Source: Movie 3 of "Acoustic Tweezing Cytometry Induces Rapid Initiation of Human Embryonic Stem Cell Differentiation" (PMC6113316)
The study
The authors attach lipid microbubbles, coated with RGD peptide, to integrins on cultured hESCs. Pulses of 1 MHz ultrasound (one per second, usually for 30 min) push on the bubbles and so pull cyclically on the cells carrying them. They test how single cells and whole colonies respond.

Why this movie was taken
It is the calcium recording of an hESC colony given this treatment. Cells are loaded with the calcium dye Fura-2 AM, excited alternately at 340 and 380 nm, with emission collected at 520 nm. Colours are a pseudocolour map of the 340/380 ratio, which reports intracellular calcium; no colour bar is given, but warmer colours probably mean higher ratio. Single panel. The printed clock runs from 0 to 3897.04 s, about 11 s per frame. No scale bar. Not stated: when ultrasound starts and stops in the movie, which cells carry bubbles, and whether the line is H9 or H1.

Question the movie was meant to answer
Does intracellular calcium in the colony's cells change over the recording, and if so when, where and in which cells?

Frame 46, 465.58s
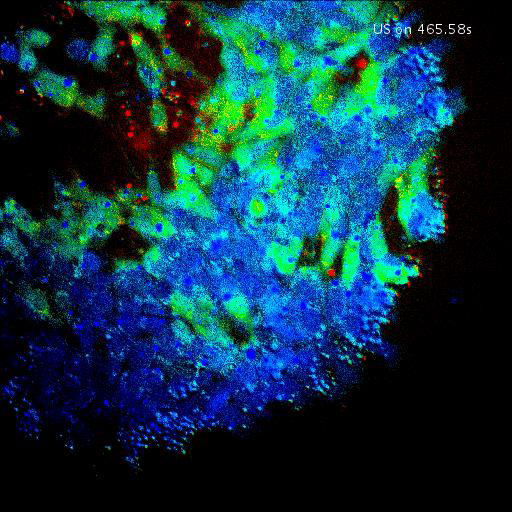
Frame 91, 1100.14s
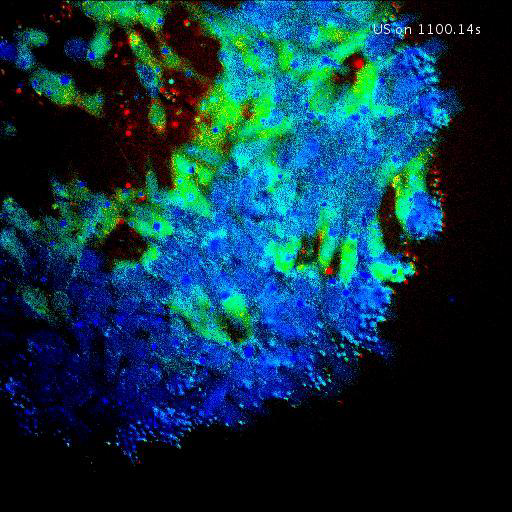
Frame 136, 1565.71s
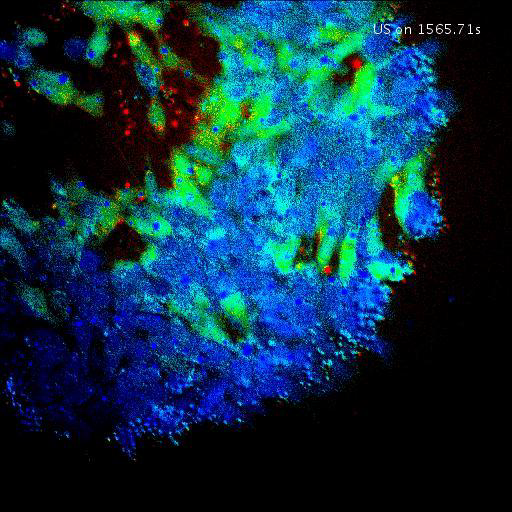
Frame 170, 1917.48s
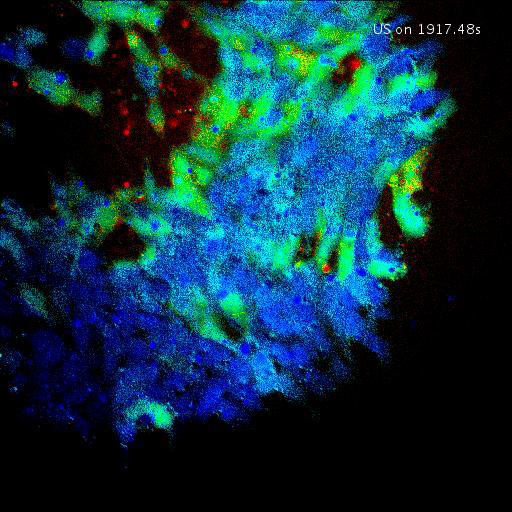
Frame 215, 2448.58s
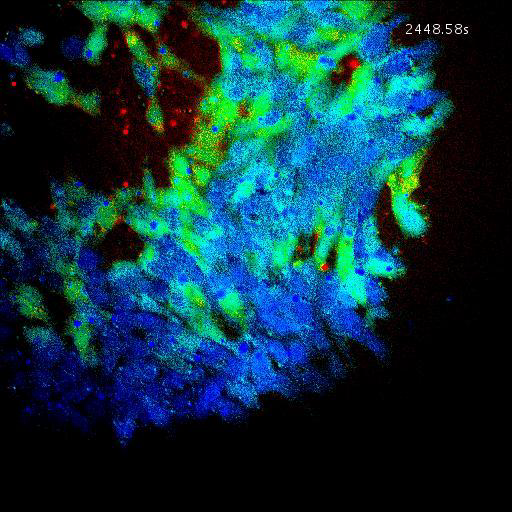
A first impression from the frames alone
Distant cells start to rise almost together after about 22 minutes of pulses, before the bead fringe leaves. Seen: the colony is quiet for over 20 minutes. Then cells beside the upper gap (from about 1600 s), a left-edge cell (1607 s) and the lower-margin arched cell (from about 1640 s) begin within about 40 s. The beads still sit on the margin at 1628 s and mostly leave between about 1690 and 1790 s. Inference: cells this far apart with no wave between them suggest a shared cue, such as accumulated mechanical load crossing a threshold, a change in acoustic output, or fluid movement that later also carried the beads off. If calcium truly precedes bead loss, being stripped cannot be the first trigger, and changed adhesion could even help release the beads. Chance clustering of spontaneous events remains possible.

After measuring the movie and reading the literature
Edge bubbles shift first, then scattered cells signal
In one stem-cell colony, four far-apart cells began to raise their calcium within about 50 seconds, some 21 minutes into the ultrasound, but bubbles on most of the colony edge had already shifted half a minute or more earlier, close to when the published protocol raises the ultrasound pressure.

The deciding tests, the ultrasound drive log and control colonies, are not available, and this is one colony. What follows is about order in time, not proven cause.

The colony carries a fringe of integrin-bound microbubbles; ultrasound runs from 300 s to about 2093 s. The first reader saw distant cells raise calcium together before the bubbles left, and proposed a shared cue such as accumulated load.

The rises are real at 4 of 4 sites. On regions chosen to avoid bubbles, a right-central cell the reader missed starts at 1566 s, the upper-gap cell at 1586 s, the left-edge cell at 1607 s, and the arched cell gradually between 1586 and 1617 s (images). Drift and splices do not explain them. The arched cell is the least secure, because bubbles overlie it.

Three parts of the claim fail. The bubbles moved first: their pattern jumps at 1524-1535 s in 4 of 6 margin regions, and the chain beneath the left-edge cell breaks up at 1576-1586 s, before that cell lights. This meets the reader's own condition for refutation; only final detachment is later. The colony was not silent before, since two cells brightened after ultrasound began. And the tightness of the reader's three sites is no more than the raised event rate predicts.

The paper describes pressure ramped from 0.03 to 0.04 to 0.05 MPa, ten minutes each. From 300 s the last step is due at 1500 s, about half a minute before the bubble jump. Interior events go from 2 in 610 s to 18 in 563 s, and a change point fitted without the bubble data falls at 1530-1540 s at two thresholds (p=0.004), but is not significant at the most permissive one (p=0.10). I infer, at about 0.6, that stronger drive moved bubbles and raised calcium activity.

Against this: southeast bubbles moved from 1473 s, two regions did not jump, no jolt marks the expected 900 s step, and activity continued after ultrasound ended. Two of the four early cells have no sustained bubble motion measured nearby.

The paper reports colony-wide calcium activity but, in the text read, not this timing, and leaves a threshold open. Figure S3, which plots this experiment, could not be opened. The nearest other paper shows bubble-triggered calcium waves in stem-cell colonies at 0.4 MPa. This is a new case of a known kind; its use is the warning that elapsed time and pressure are confounded in this protocol.

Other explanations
1. Accumulated load crossing a threshold with unchanged drive (0.15). For: low rate for about 10 min before. Against: bubbles themselves shift in 4 of 6 regions within one or two frames, and a programmed step lies nearby. Progressive weakening of bubble bonds is not excluded (SE moves at 1473 s).
2. Fluid movement or stage disturbance (0.08). For: could move bubbles together. Against: two interior patches move no more than about 0.1-0.2 px, and bubble motion lasts minutes.
3. Chance fluctuation of ongoing cell events (0.12 for the rate change; likely for the exact tightness of the three sites). For: checks (all tiles, lowest threshold p=0.11; continued events after ultrasound). Against: change point p=0.004 at two thresholds.
4. Membrane perforation. Suggested for a later margin cell: patch red at frame 158, dark at 159, neighbour yellow by 161, 1 case, no dye test. Not seen in the first 4 cells.
5. Display or bubble artefact (0.05). The left-edge, upper-gap and right-central cells are cell-shaped; the arched cell's early, small rise remains the least secure.

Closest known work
PMC6113316 (opened): same movie; reports colony-wide calcium activity and, separately, the pressure ramp.
PMC7589565 (opened at passages), nearest outside paper: hESC colonies, RGD microbubbles, ratio calcium imaging; one 8 us, 0.4 MPa pulse perforates cells and raises calcium also in non-perforated neighbours as waves. Differs: about eightfold higher pressure, single pulse, connected waves. What is left as new: under low-pressure repeated pulses, bubble shift precedes scattered calcium rises in 4 of 4 cells and coincides with a rate change, near the nominal last pressure step, in one colony.
PMC10590420 (opened at passages): follow-up; ramping compensates bubble shrinkage and higher strain gives more OCT4 loss; my calcium search terms returned no passage on calcium.
PMC6450871, PMC8780975: abstracts only, related physics.

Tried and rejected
Whole-frame difference and mean ratio do not time the events. Patch registration showed only slow creep and small steps. Arch boxes in checks overlapped bubbles and were replaced. The all-tile event list contains some bubble artefacts; interior tiles were re-tested. Results against my reading: lowest threshold p=0.11 for all tiles and change point p=0.10 interior; pre-ultrasound event rate at that threshold (7 in 176 s) is as high as during the last stage, probably early settling; no signature at 900 s; early motion in SE; persistence after ultrasound. Movies 1 and 2 carry no calcium signal.

